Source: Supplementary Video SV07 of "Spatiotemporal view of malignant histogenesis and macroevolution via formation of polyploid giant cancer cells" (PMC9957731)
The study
The authors grow organoids from human high-grade serous carcinoma cells (line MDA-HGSC-2414), label membranes, nuclei, spindles or cell cycle phase with fluorescent markers, and use long-term live imaging to follow how cells and nuclei behave as the organoids develop.

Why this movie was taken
The authors sort their organoids into two types by structure and compare how they grow. Organoids were cultured on slides so that nuclei and mitotic figures could be identified and counted. Left panel: an organoid labelled well-cellularized (type 1, Fig. 6A). Right panel: one labelled poorly cellularized (type 2, Fig. 6B). Both show H2B-mCherry, which marks chromatin, colour-coded by intensity (dark purple low, through red and orange, to white high; scale 0 to 65535) as an indication of relative DNA content. No drug treatment is mentioned. The printed clock (hours:minutes:seconds) runs from 0:00:00 to 159:45:00; the interval between frames is not stated. Scale bar 100 µm.

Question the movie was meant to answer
How do the number, size, shape and H2B signal of nuclei, and the divisions seen, change over time in each organoid, and do the two differ?

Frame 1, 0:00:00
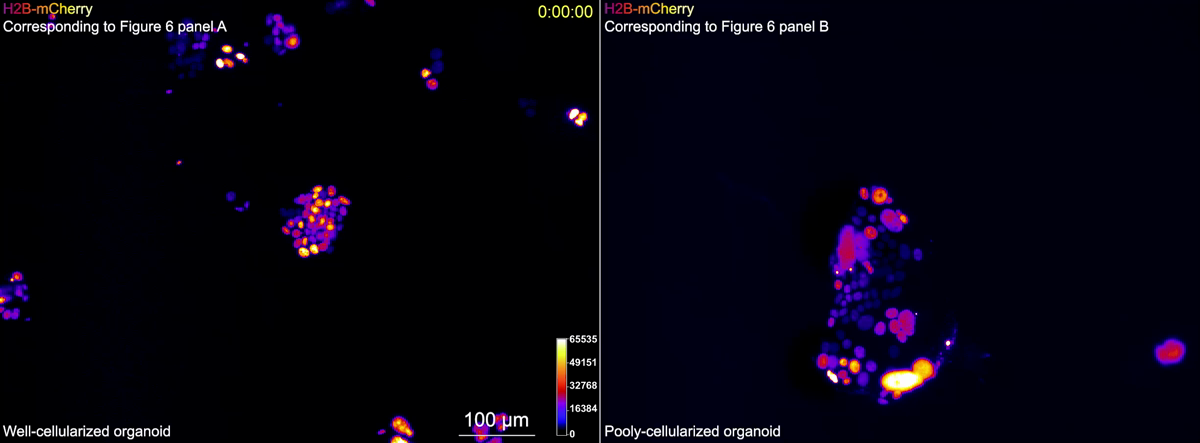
These are human high-grade serous carcinoma cells growing as organoids, with H2B-mCherry built into their nucleosomes so that every nucleus reports its chromatin. Normally a cell copies its DNA once, condenses it, and divides it between two similar daughters. From other work, this cancer usually lacks functional p53, so cells that slip out of mitosis, fail cytokinesis or re-replicate their DNA can survive as polyploid or multinucleated cells. The movie asks whether nuclei in the two organoid types multiply by division or enlarge without it.

The well-cellularized organoid begins as a compact cluster, under 100 µm across, of dozens of closely packed nuclei of similar small size. The poorly cellularized one is already heterogeneous: many small, dim nuclei lie among giant ones, several times wider, some lobed or grouped like multiple nuclei within one cell. The brightest giant, at its lower end, saturates the scale, consistent with a large DNA load.

Brightness alone is ambiguous, because small nuclei in the compact organoid also range from dim to near-saturated; reporter expression and chromatin compaction probably contribute, so size must be read alongside signal. The tiny, intense bodies in the poorly cellularized organoid may be pyknotic fragments. A single frame shows neither how the giants arose nor whether they still divide.

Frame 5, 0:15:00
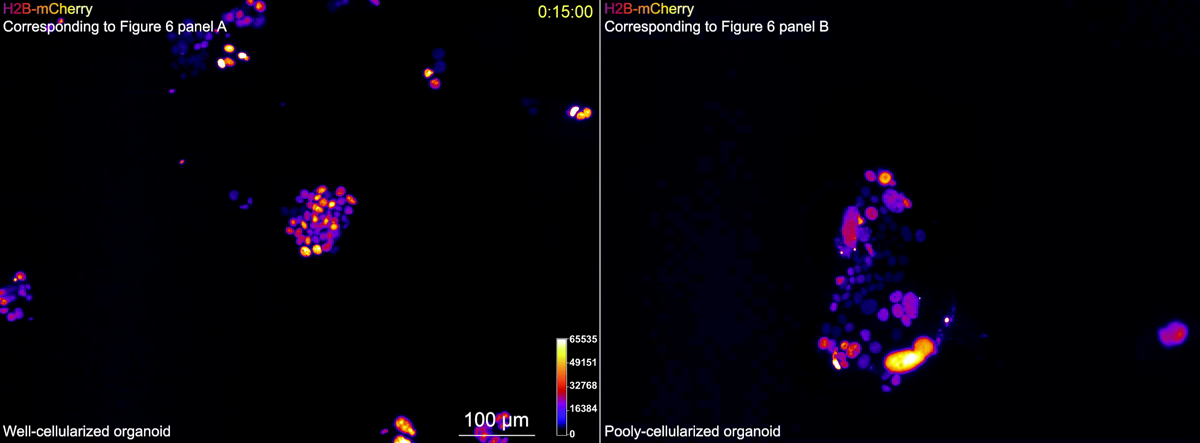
Neither organoid has visibly changed its nuclear population, as expected over fifteen minutes, a small part of a typical human cell cycle. The compact organoid keeps its dense cluster of small nuclei, with no clear division. In the poorly cellularized organoid the giants keep their size and grouping: the elongated one along its flank, the lobed cluster near its middle and the two-part body at its lower end. Its upward displacement is shared by the isolated nucleus far to the side, so the field or gel probably shifted rather than cells migrating.

Several giants, including the brightest, lose signal without shrinking, while a nucleus near the top brightens. DNA content cannot plausibly fall and rise like this in interphase nuclei so quickly, so a change of focal plane is the likelier cause, and it could also explain the bright body now beside the elongated giant. This strengthens the caution against reading ploidy from brightness alone.

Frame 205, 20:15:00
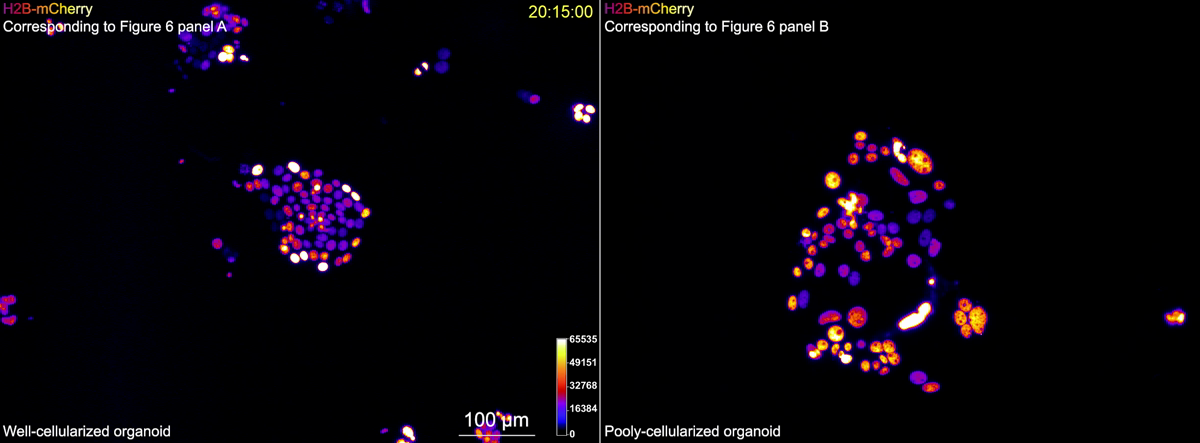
Both organoids are flattening and spreading, probably as their cells attach to the slide, and both are already dividing. In the compact organoid, a saturated rim nucleus condenses at about 13.5 hours and becomes two by 14.75; other pairs part along the same flank and in a short new tongue of nuclei between 15.25 and 19 hours. More nuclei are therefore resolved through division as well as flattening. Rim nuclei have brightened while most interior ones stay small and dim, a pattern that focus, compaction, expression or DNA content could produce.

In the poorly cellularized organoid, neighbouring mitoses end differently. At the lower end, a small bright nucleus forms a plate at about 17 hours and two sisters by 18.25. Close by, another condenses at 15.25 hours, stays compact until about 17.25 and returns as one bean-shaped nucleus by 18.25, so it left mitosis without visible separation. The elongated flank giant becomes an irregular, intense mass within about an hour and stays so, more consistent with death than division. The lobed cluster travels outward as a unit, its nucleolus-like holes becoming clear, supporting one multinucleated cell.

The lower giant narrows while saturating, so its brightness probably reflects compaction, perhaps pyknosis, rather than the large DNA load I suggested.

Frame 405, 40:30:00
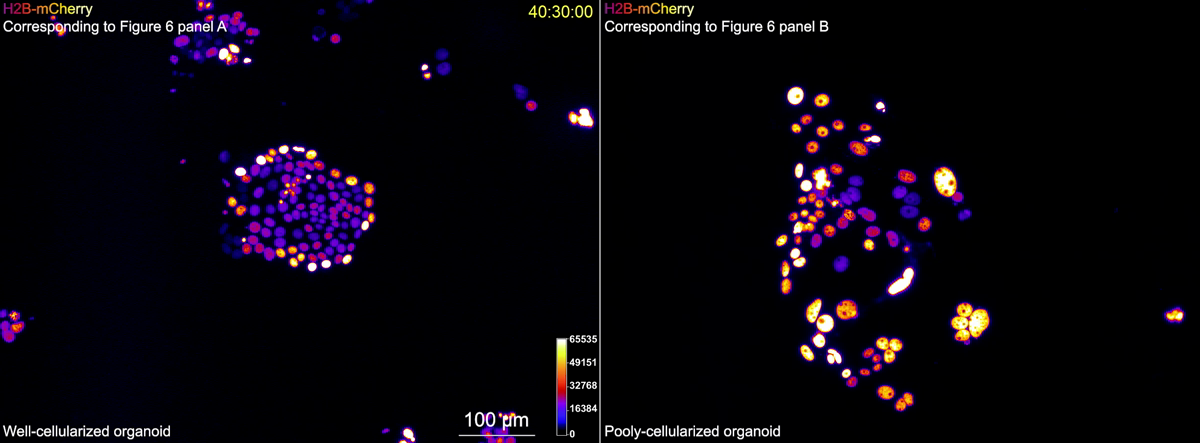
The compact organoid is gaining cells by division while staying tightly packed: about 60 resolvable nuclei become more than 90, mostly small. Interior plates part into pairs at about 22.75 and 24 hours, and a saturated rim nucleus splits at about 36. The tongue of nuclei is drawn back into a rounder outline. A lone nucleus beside it swings round together with its debris and is gone by 24 hours, so it was probably floating and did not join.

The poorly cellularized organoid spreads and loosens. At its lower end, a nucleus condenses by 31.25 hours and two daughters lie apart by 32.25. A saturated flank nucleus condenses at 34 hours, breaks into several masses by 35.5, and resolves into two sisters and a small fragment by 36.5, as expected when chromosomes lag or the spindle is multipolar.

The upper giant moves outward, enlarging and brightening while keeping clear nucleoli; growth without division, perhaps with DNA replication, fits this, though flattening or reporter build-up could contribute. The bean-shaped nucleus bends into a dumbbell, then becomes one tapered body by about 33 hours, so it deformed rather than divided.

The flank mass and the narrowed lower giant stay intensely condensed, favouring death. Two bright bodies near the upper giant drift apart without decondensing, one with a dimmer nucleus attached.

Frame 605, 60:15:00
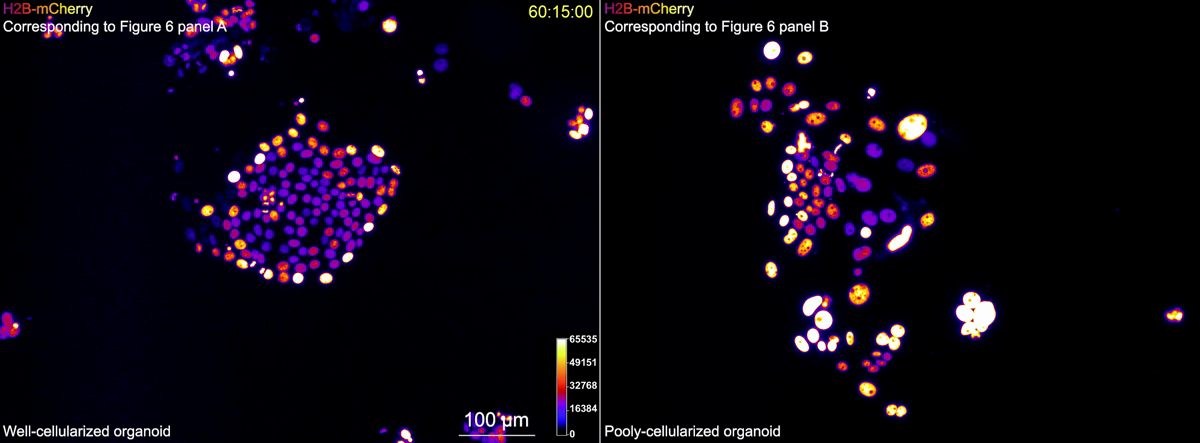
Small nuclei in the poorly cellularized organoid still divide, but brighter and larger ones are starting to fail. On the flank, a dim nucleus holds a plate at 48.5 to 49.75 hours, parts in two at 50.25 and decondenses into small nuclei by 51.5. At the upper edge, a plate at about 54 hours gives two dimmer nuclei by 56.25. Its neighbour, condensed into coarse threads at 49 hours, stays a rosette until about 57 hours and then becomes one interphase-like nucleus by 58.75, which favours mitotic slippage. Two saturated flank nuclei form plates between about 42 and 46 hours: one stretches into an arc near 43.75 hours but ends as a single curved nucleus, the other as a single textured one, so segregation probably failed in both.

The upper giant grows from about 840 to 1,000 µm² and stays in interphase. The lobed cluster now saturates, so further DNA gain cannot be read from its signal; replication and reporter build-up both remain possible. The flank mass stays condensed, still favouring death.

The compact organoid widens from roughly 95 to 130 resolvable nuclei, with brief plates and parting pairs among them, and sends a new tongue of cells from its upper edge. Bright fragments persisting in its interior suggest some cell death despite net growth.

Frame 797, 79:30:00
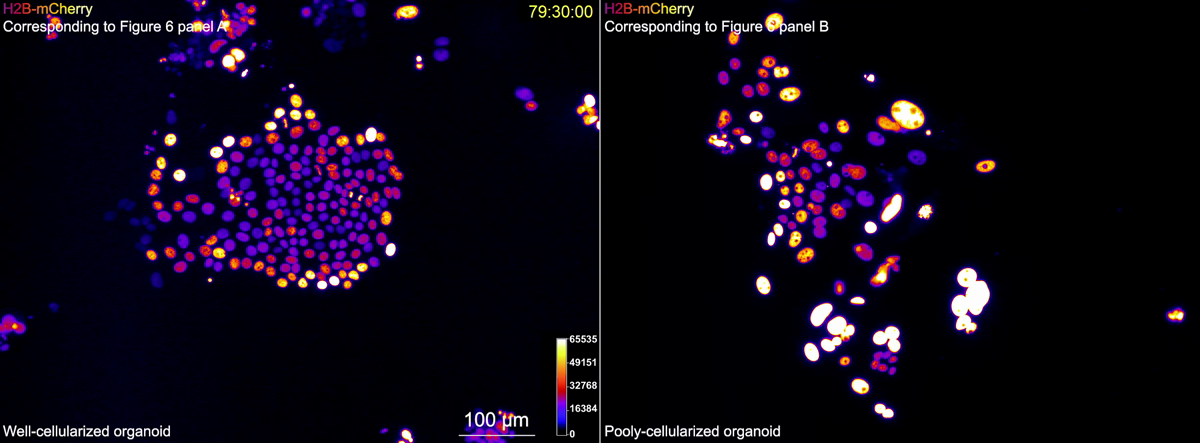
Mitosis is failing in several ways among the larger cells of the poorly cellularized organoid, although small nuclei such as one at its upper edge still divide, near 65 hours. At that edge, a bright nucleus and its attached dimmer partner condense together at 63 hours into one rosette, as a binucleate cell would. The rosette lasts until about 76 hours, compacts, and by 79.5 hours loosens into one lobed nucleus, so slippage after long arrest is likeliest. Beside the upper giant, another nucleus condenses at 71 hours, narrows to a band by 75.5 and relaxes into one elongated body by 79.5; the giant may hide a second daughter. The round, multi-nucleolated nucleus lower down condenses at 77.5 hours and forms a three-armed plate by 78.25, suggesting a tripolar spindle. By 79.5 hours its chromatin is one large mass with a smaller, dimmer body alongside, so segregation is unequal. A budded nucleus near the elongated bright body now forms a granular rosette, probably prometaphase.

The upper giant stays in interphase. The lobed cluster rearranges into a chain but remains together, so its nuclei move without visible division.

The compact organoid adds small nuclei, with repeated plates and pairs at rim and interior, and spreads sideways, its brighter edge cells forming an arc around a gap. Scattered fragments suggest limited death.

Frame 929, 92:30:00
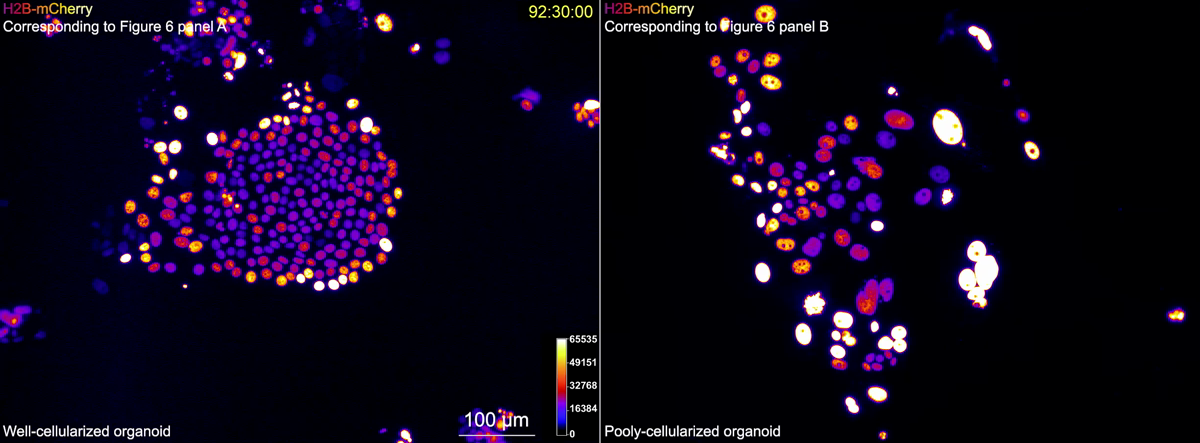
Large nuclei in the poorly cellularized organoid are entering mitosis but failing to complete it normally. The products of the three-armed plate relax by about 82 hours into a large interphase-like nucleus with a smaller lobed one alongside; these stay together through 92.5 hours, which suggests unequal segregation without cell separation. Beside the upper giant, the former rosette rounds into one large nucleus, and no hidden daughter appears as the giant moves away, strengthening slippage. The neighbouring granular rosette stays condensed for all 13 hours, suggesting prolonged arrest or, less likely, death in mitosis. Near the lower end, a saturated large nucleus condenses within about half an hour, by 88.75 hours, into a spiky chromosome mass, so big, bright nuclei can still start mitosis.

The elongated bright body shifts past the giant by roughly 150 µm in under an hour, near 86 hours. That is too fast for ordinary cell crawling, so it is probably a dead body that has detached.

The compact organoid packs more small nuclei into a rounder outline. Brief, thin interior bars at 82 to 86 hours, like those seen since the first day, fit metaphase or anaphase and show division continuing.

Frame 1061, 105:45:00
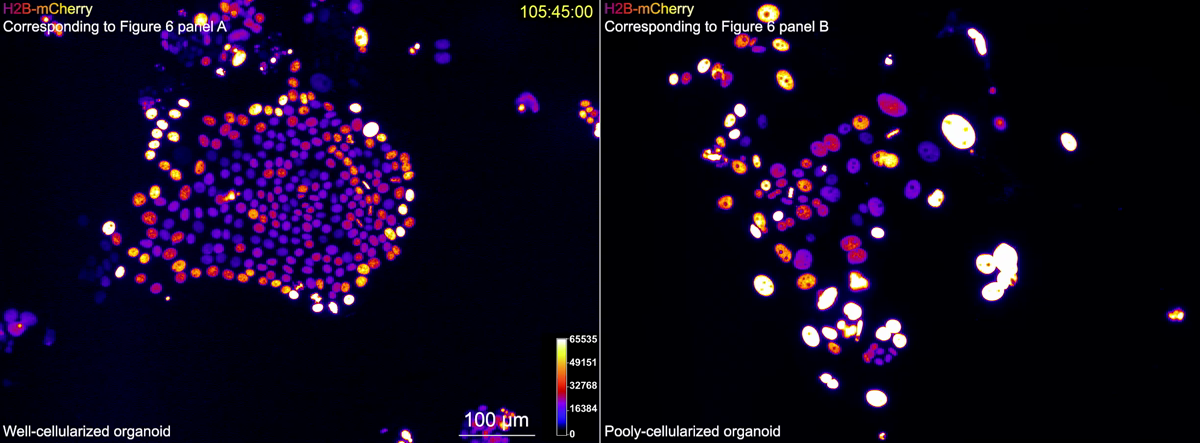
Failed divisions in the poorly cellularized organoid are producing single large nuclei, and at least one such cell re-enters mitosis. The spiky rosette near the lower end stays condensed for about fourteen hours, then smooths by 103.25 hours into one nucleus that elongates without a visible sister. This favours mitotic slippage after prolonged arrest, probably because the spindle cannot satisfy its checkpoint. The granular rosette near the upper giant loosens from about 96 hours into one compact body with a nucleolus-like hole by 99, so it too probably slipped, after some 17 hours of arrest.

The large nucleus left by the three-armed plate condenses again at about 101.75 hours. Its smaller neighbour vanishes as a separate nucleus at the same time, suggesting that they shared a cytoplasm and entered mitosis together. The chromatin first forms radiating arms and is still one compact mass at 105.75 hours. A dim nucleus below the upper edge, by contrast, forms a narrow, metaphase-like plate.

The compact organoid spreads toward its left side while keeping small nuclei; several interior plates at 103.75 and 105.75 hours indicate continuing, brief mitoses.

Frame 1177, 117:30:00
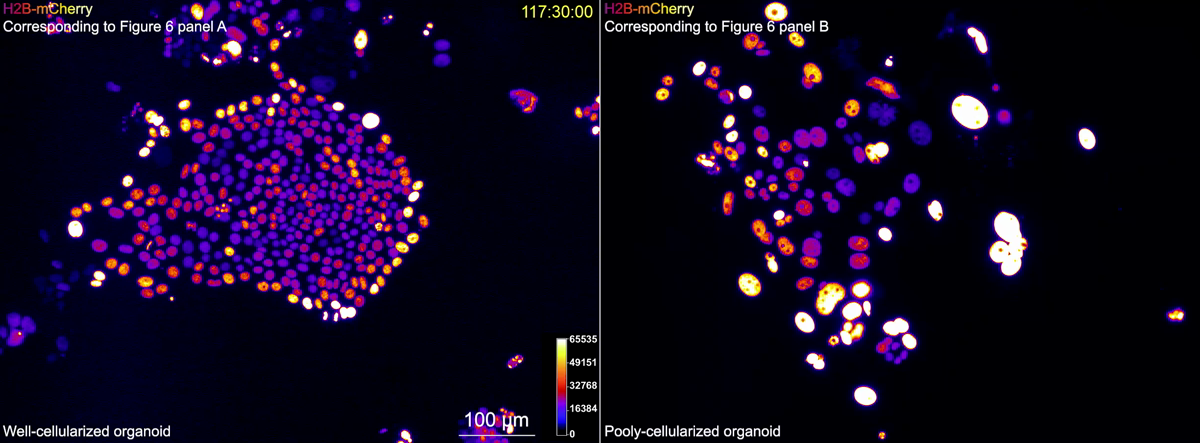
Cells in the poorly cellularized organoid still show two outcomes of mitosis. A medium-sized nucleus on the lower flank condenses at 109, forms a plate by 109.75 hours, and by about 111 hours two compact sisters lie apart. They then decondense into smaller nuclei, so a complete division takes roughly two hours here. By contrast, the dim plate near the upper giant, which I offered as a normal-looking mitosis, becomes one petal-like group of nuclear lobes by 108 hours and stays so. Its chromosomes probably re-enclosed in several clumps without proper segregation; slippage or failed division could both do this.

The re-condensed large nucleus rounds up but remains compact throughout, suggesting prolonged mitotic arrest, although death is possible. Beside it, the elongated saturated nucleus left by the spiky rosette swells into a lobed one with clear nucleoli, losing brightness as it decondenses, which supports mitotic exit without division.

The compact organoid keeps small nuclei and occasional brief plates while its left side extends toward a point, suggesting collective migration alongside division.

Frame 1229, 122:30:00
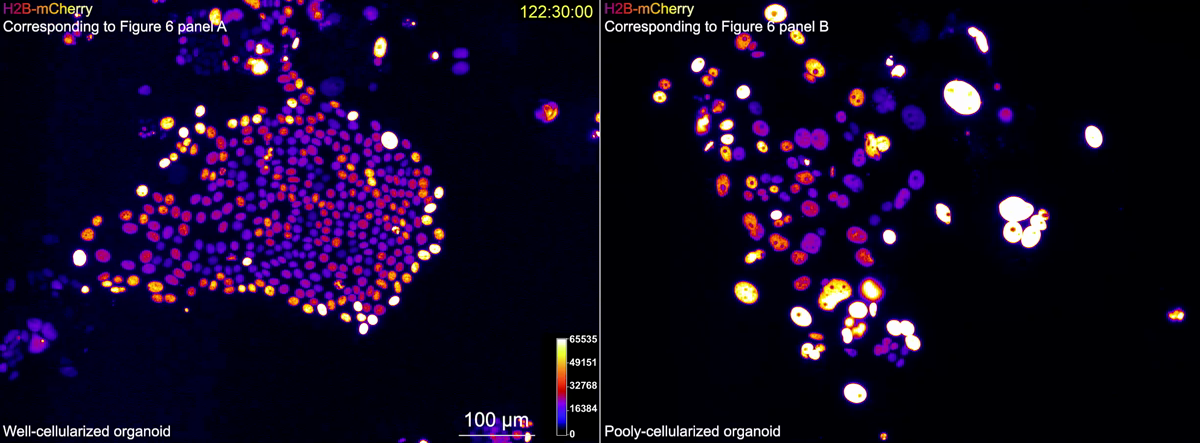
One cell in the poorly cellularized organoid is probably dying rather than dividing. The stretched, irregular nucleus beside the upper giant thins, brightens and collapses between about 119 and 122 hours into a small saturated body, with no plate or sisters. Its brightness rises as its area falls, so it reports compaction rather than DNA gain. This is the nucleus that left mitosis undivided at about 77 to 79 hours, so the cell outlived its failed division by some 40 hours.

The re-condensed large nucleus lower down is still compact after about 21 hours, but its chromatin lengthens and turns within what looks like a rounded cell. A spindle still moving chromosomes could do this, favouring prolonged arrest over death. The lobed cluster opens into an arc around a gap yet stays together, again showing nuclear movement without division. Meanwhile a small dim nucleus forms a thin metaphase-like plate by 122.5 hours.

The compact organoid keeps small nuclei and brief interior plates. A condensed nucleus at its left tip apparently splits in two by 119.25 hours, and a thickening stream of nuclei links its upper edge to neighbouring cells, probably through migration.

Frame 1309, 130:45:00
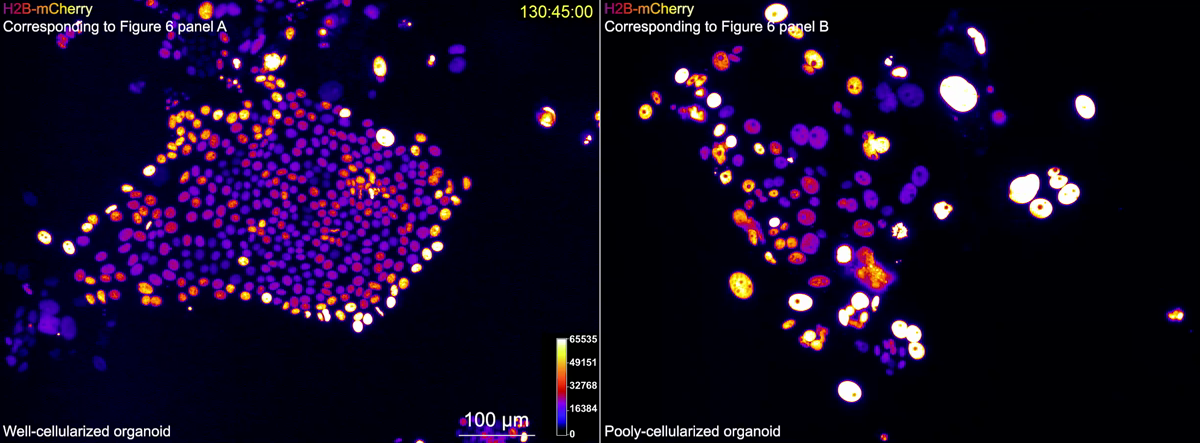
A large nucleus in the poorly cellularized organoid ends its long mitotic arrest without dividing. Its compact chromatin loosens at about 125 hours into a smooth, dimmer body lacking nucleoli, then breaks by 129.5 to 130.75 hours into a granular mass with a diffuse halo. Death after roughly 23 hours of arrest is likeliest, though exit into a misshapen nucleus is possible; no sisters appear. The lobed neighbour condenses abruptly at about 124.5 hours, as at mitotic entry, then rounds and buds off small bright bodies by 127 to 129 hours, so it may be dying in mitosis. A smaller saturated nucleus nearby rounds, then becomes a spiky rosette by 129.5 hours, consistent with prometaphase.

The lobed cluster now separates into two groups. Without a membrane marker, nuclei spreading within one cytoplasm cannot be distinguished from the cell splitting without mitosis.

The compact organoid shows brief condensed bars at its upper-left rim around 124 hours, followed by more small nuclei there, supporting division. Branched interior figures at 129.5 hours give way to clustered bright nuclei; multipolar mitosis or several adjacent divisions could explain them.

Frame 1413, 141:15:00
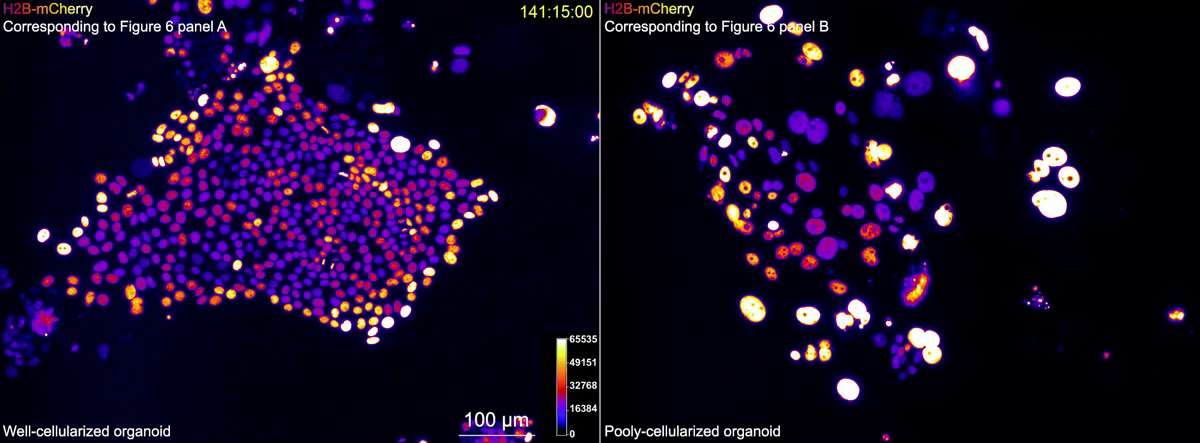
A failed division in the poorly cellularized organoid is being repeated. The petal-like nucleus near the upper giant, left whole at about 108 hours, condenses into a three-armed plate by 132.25 hours. At 133 hours the arms split into three chromatin groups, a tripolar anaphase, which extra centrosomes from the earlier failure could drive. Within about half an hour the groups come back together, and by 135.75 hours there is one dim, lobed nucleus. Daughter nuclei reconverging after anaphase, with failed cytokinesis, also occurs in other cultured high-grade serous carcinoma cells (PMC7018727).

After days in interphase, during which it reached about 1,700 µm², the upper giant contracts abruptly between 137 and 137.5 hours and rounds up, with knobs and a faint cloud at its edge by 141.25; death seems likelier than mitosis. The halo-bearing granular mass shrinks amid fragments, strengthening death there. The spiky rosette stays condensed for about ten hours, then compacts, leaving slippage or death open.

The outer nuclear cluster rotates and stays together, favouring one multinucleated cell over the splitting I raised.

The compact organoid keeps small nuclei and brief plates while drawing out its right corner, consistent with division plus collective migration.

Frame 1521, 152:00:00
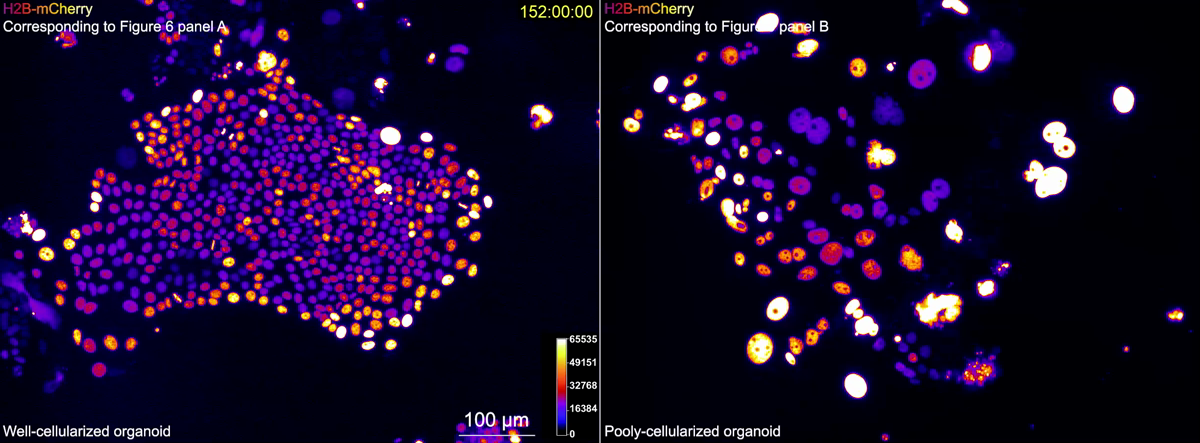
Three large, saturated nuclei touching at the lower end of the poorly cellularized organoid enter mitosis together. Their chromatin turns granular at about 143.75 hours, becomes spiky in at least two of them at 144.25, and is one chromosome mass by 144.5. A multinucleated cell would explain this, because nuclei in shared cytoplasm receive the same entry signal. The mass stays condensed and becomes a broad, irregular band by 152 hours without visible sisters, so chromosome alignment is probably failing, although death in mitosis is possible.

Nearby, the compact body left by the last spiky rosette loosens into a single textured nucleus by about 143.5 hours, which favours slippage. Its neighbour only compacts further. The granular mass drifts downward with its fragments and rebuilds no nucleus, and the contracted upper giant tumbles beside a faint cloud, drifting out of view and back, as detached dead bodies would. The outer nuclei close ranks, again moving without dividing.

The compact organoid keeps many small nuclei and brief plates while its right side rounds up. Bright fragments appear inside and at its left margin, suggesting some death alongside division.

